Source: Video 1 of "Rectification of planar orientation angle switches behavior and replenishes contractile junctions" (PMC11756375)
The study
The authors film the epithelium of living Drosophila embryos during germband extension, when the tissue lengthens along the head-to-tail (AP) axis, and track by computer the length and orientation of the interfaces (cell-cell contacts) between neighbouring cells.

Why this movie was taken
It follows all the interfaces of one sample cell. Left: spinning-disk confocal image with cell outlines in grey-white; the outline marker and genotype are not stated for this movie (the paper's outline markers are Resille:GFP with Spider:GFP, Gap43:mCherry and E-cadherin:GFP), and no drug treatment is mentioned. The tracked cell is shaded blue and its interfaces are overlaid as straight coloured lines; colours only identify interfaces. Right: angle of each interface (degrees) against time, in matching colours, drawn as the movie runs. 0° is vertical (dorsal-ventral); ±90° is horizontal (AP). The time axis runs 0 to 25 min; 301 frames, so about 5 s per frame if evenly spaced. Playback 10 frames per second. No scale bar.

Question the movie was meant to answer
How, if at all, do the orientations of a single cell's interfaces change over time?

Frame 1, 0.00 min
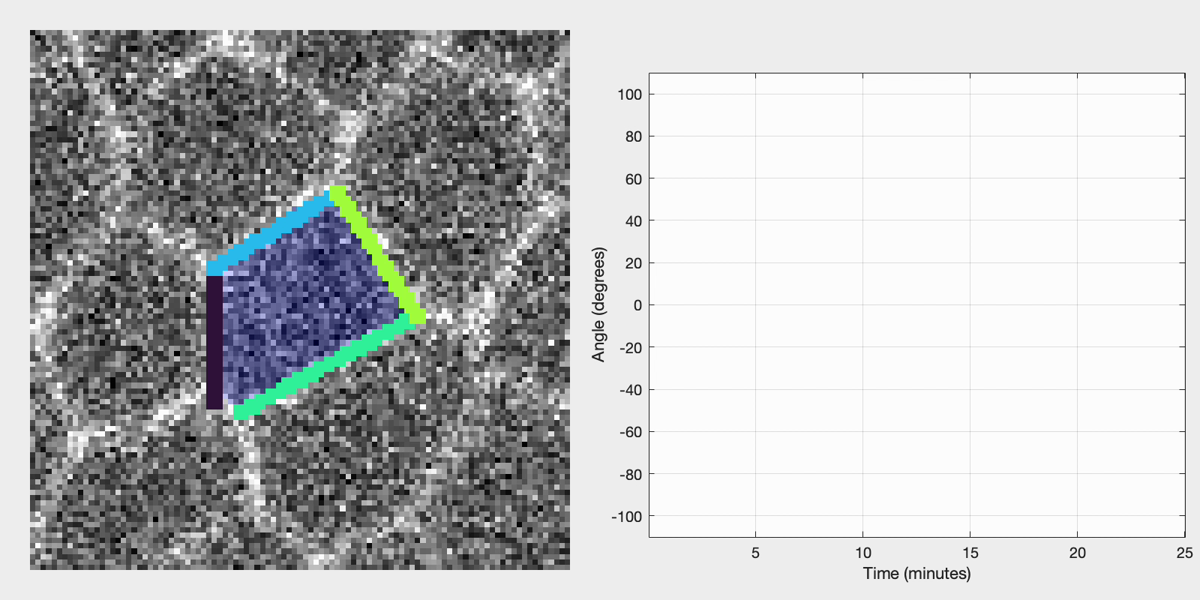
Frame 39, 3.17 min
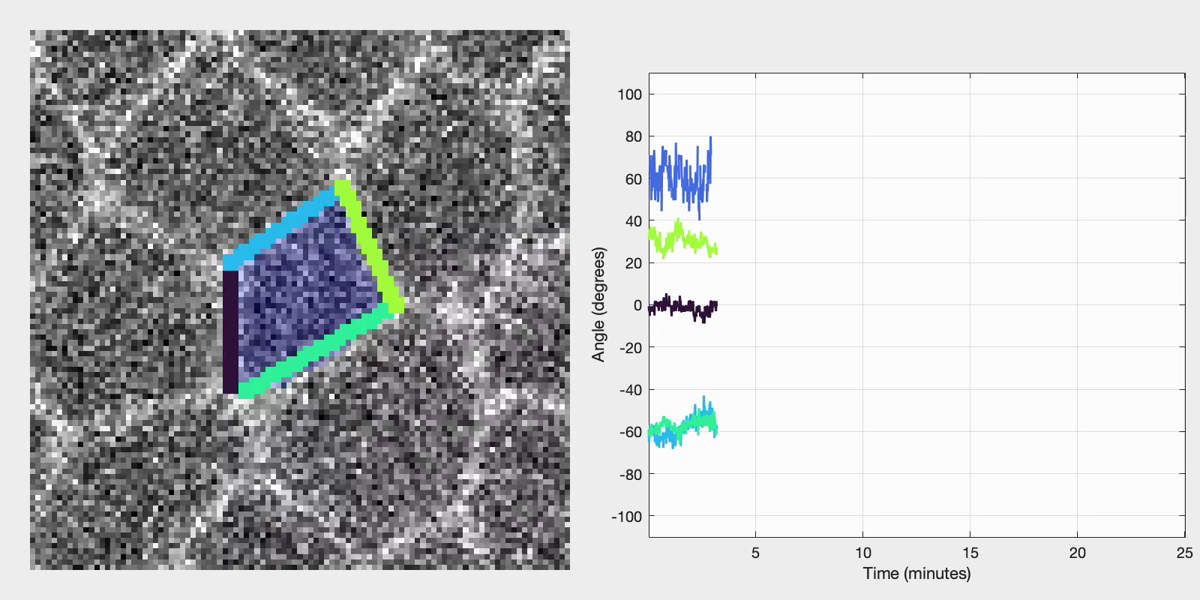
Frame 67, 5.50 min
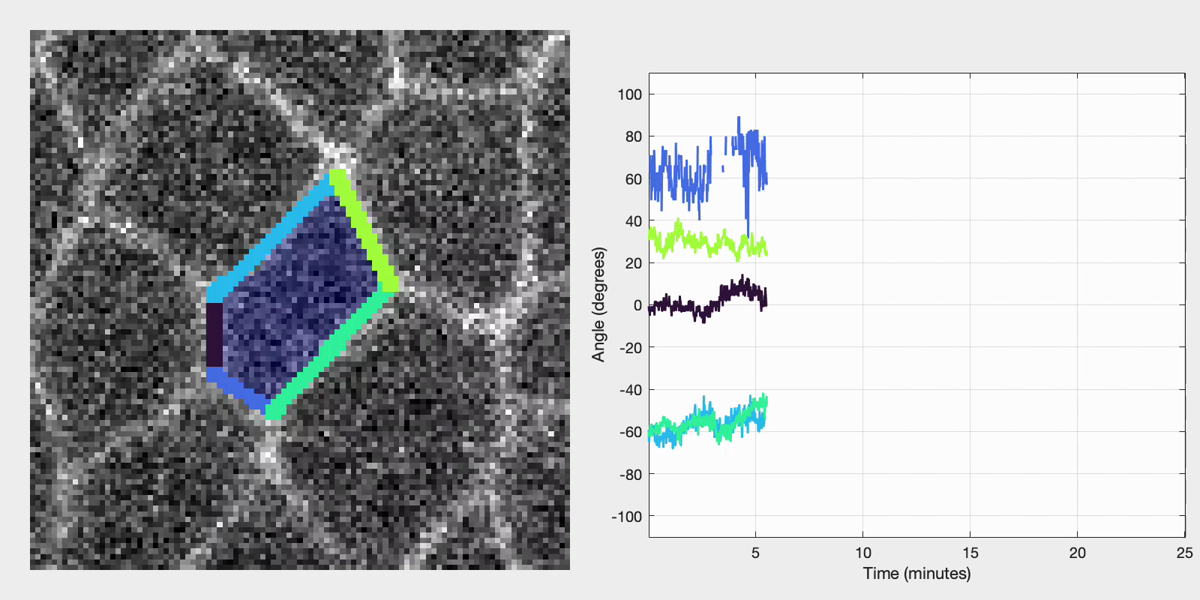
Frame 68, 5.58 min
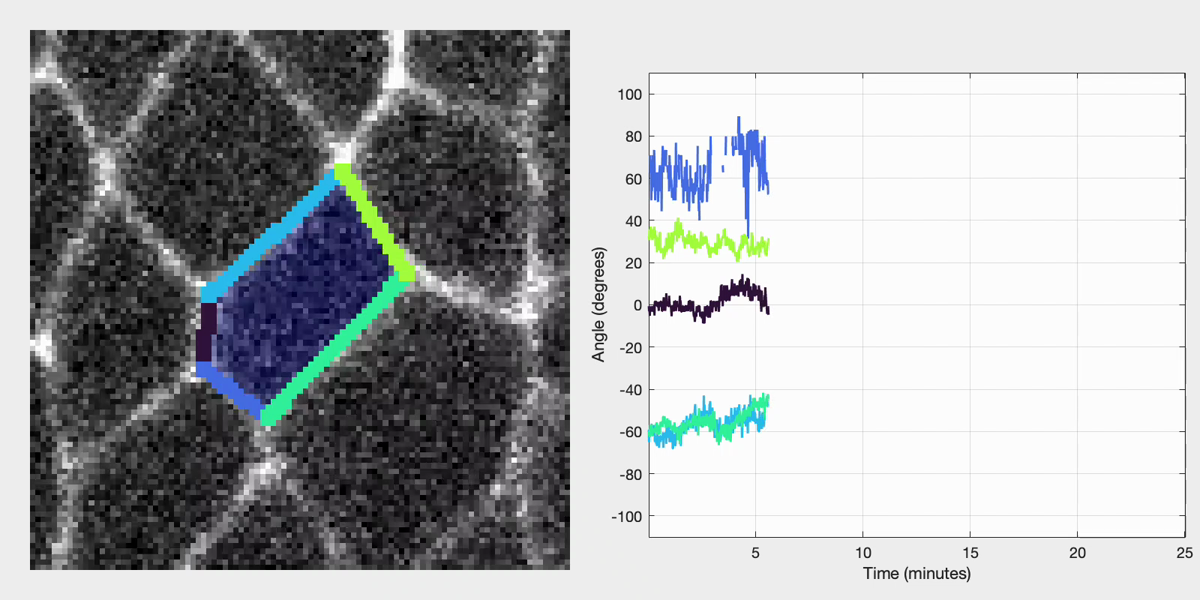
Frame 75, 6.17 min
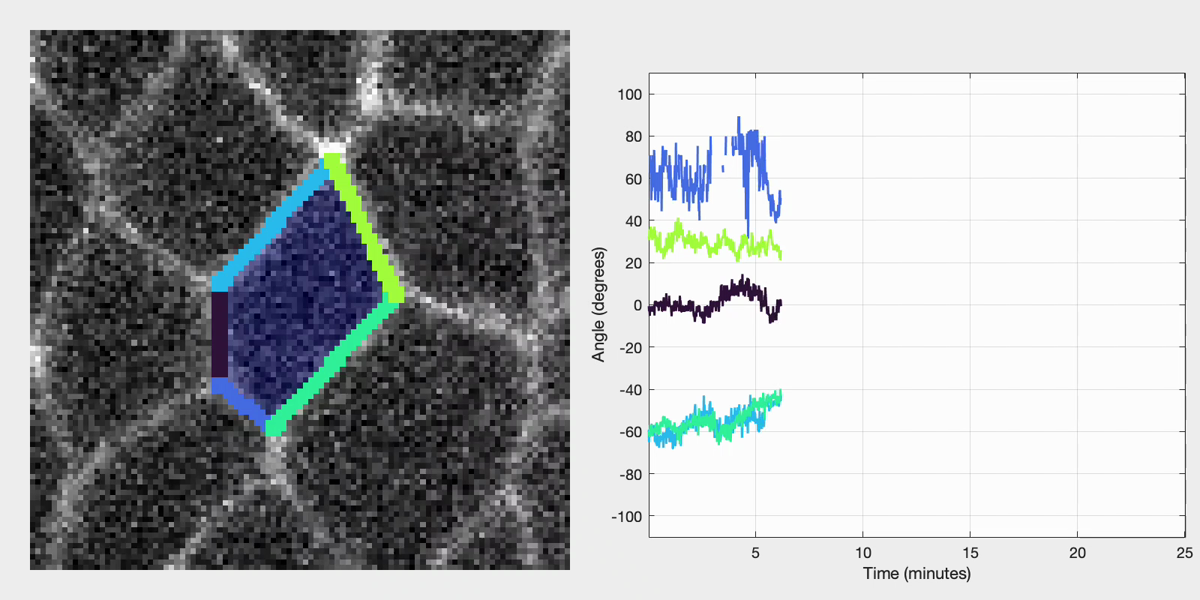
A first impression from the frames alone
Opposite contacts turn as parallel pairs, then uncouple. Seen: the upper left and lower right traces nearly overlie from about -60 to about -25 degrees until the latter vanishes near 15.5 min. The upper and lower contacts, born on opposite sides, overlie from about 9 to 17 min and then part. The upper right contact, born near 17 min, converges on the lower left trace by about 21-22 min. The notes describe individual turns but not this pairing. Inference: the cell tends to deform as a near centrosymmetric polygon, which points to a cell-wide stress, for example medial actomyosin or a force balance across the cell, acting together with independent contact-by-contact contraction. The uncoupling suggests when local exchange dominates.

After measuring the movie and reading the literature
Opposite cell contacts turn alike, without detectable coupling
In one fly embryo cell, contacts on opposite sides turn in near-parallel for minutes, but in a second movie opposite contacts of one cell agreed no more than equally tilted contacts of different cells, so the pairing fits the published drift of contacts towards vertical and shows no measurable link across the cell.

Three limits come first. Neither movie images myosin, so no mechanism was tested. The many-cell test rests on one field from one embryo. The pairing itself was seen in a single cell.

In that cell, 3 of 3 named opposite pairs overlap for part of the time. Upper-left and lower-right run together for 15 minutes with an rms difference of 5.6 degrees. Upper and lower overlie until about 16 minutes, then part by 20-26 degrees. Upper-right joins lower-left near 24 minutes, later than the reader said. A fourth opposite pair, left out by the reader, is never parallel. Minute-scale turns are not significantly correlated in any of the three pairs, and slow trends make non-opposite pairs look just as tightly related.

I tracked the field in Video 4, recovering the paper's drift toward vertical (Fig. 3C). Near-parallel opposite sides, from 228 cells, have 3-minute rotation rates correlated at 0.25; matched contacts sharing no cell give 0.23. After removing the angle rule these are 0.098 and 0.096, difference 0.005 [-0.057, 0.070]. Cell by cell, 104 of 166 are positive, against 101 [90, 111] for matched control groups. Parallel pairs also persist equally: ten-minute medians 10.5 and 10.6 degrees.

Some results go against a simple dismissal. Simulated polygons with independently moving vertices give about zero, so opposite sides do beat closure alone; the reader's literal refutation is not met. The excess is simply not specific to being in one cell. At 1 minute opposite pairs are slightly, not significantly, higher (0.060 against 0.031). Angle explains only 14% of 3-minute rotation variance. Injected cell-wide deformation shows that 20% of residual variance would be detected, 10% only marginally.

The best account, at about 80%, is that opposite sides start nearly parallel and each follows the published angle-dependent drift, with a small contribution from motion shared across the tissue. For the main cell this is inferred. The parting near 17 minutes coincides with a new contact beside the upper one; one event cannot establish a cause.

All 12 source figures were opened; none seen compares opposite sides of a cell. The nearest opened work, Vanderleest 2018, reports inward coupling of opposite vertices over about 25 seconds. My cell-frame vertex measurement shows the same ordering, with a known positive offset, and does not conflict with a null for rotation over minutes. The finding is an ordinary consequence of a published rule, as far as this one field can show.

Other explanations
1. Cell-wide stress (medial actomyosin or cell force balance). For: overlap in this one cell; published radial coupling of opposite vertices; in my cell-frame vertex measurement, inward motion at 30 s correlates most for opposite vertices (0.37), then intermediate (0.29), then adjacent (0.17). Against: no opposite-pair excess in rotation at 3 or 5 min (5 min: 0.061 against 0.129) and 0 of 3 pairs co-fluctuate in the main cell. Mechanism untested. About 8%.
2. Shared tissue strain or local rotation. For: the residual correlation of about 0.1 is shared by contacts of different cells, near and far. Likely a small contributor (about 40%); main cause about 7%.
3. Polygon closure. Came out against: null r near 0, so it does not make opposite sides turn alike. It may favour parallel starts, which I did not test.
4. Display artefact. The long sky/teal pair is real (overlay and plot agree); early yellow/orange agreement is inflated by quantised short contacts.
5. Uncoupling marks a switch to local exchange. One event in one cell: yellow/orange part as the red contact appears beside yellow near 17 min. Consistent with a T1 displacing one end of yellow; cannot be tested with n=1.

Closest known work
PMC11756375 (source, opened): same movie, traces and rotation rule. Left over: the explicit comparison of opposite sides, which here gives a null result.
PMC6037471 (Vanderleest 2018, same laboratories, opened by passages) is the nearest for the proposed coupling: opposite vertices of a germband cell move inward together, while the ends of a contracting contact do not. Same: opposite-side coordination, same tissue. Different: radial vertex motion over about 25 s, not contact rotation over minutes. Nothing positive is left as new.
Search abstracts or openings only, not opened: PMC7277128 (vertex-model force networks), PMC4636290 and PMC11081494 (external pulls and cell shape in the germband); none mentions opposite-contact rotation there.

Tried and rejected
- My first report said the reader's refutation (no better than polygon closure) was close to met. The polygon null, now run, contradicts this: opposite pairs exceed it (0.098 against about 0). What fails is cell specificity, since non-cellmates exceed it equally.
- Real-data positive control for cell-wide motion: contact midpoints with local-flow subtraction gave negative r (-0.36 to -0.48 opposite, -0.28 to -0.39 control), and raw vertex motion gave about -0.9 for every category because tissue drift dominates. In the cell frame the published order appears (0.37, 0.29, 0.17), but subtracting the cell mean itself adds a positive offset of about 0.2 for all pairs, and no non-cellmate version exists. So only the order is used: it shows the tracking can see opposite-vertex motion, not that the rotation test is equally sensitive.
- Raw within-cell correlations rejected as trend-driven.
- Overlay angles of very short contacts unreliable; plot traces used.
- Adjacent near-parallel pairs too few at 3-5 min.

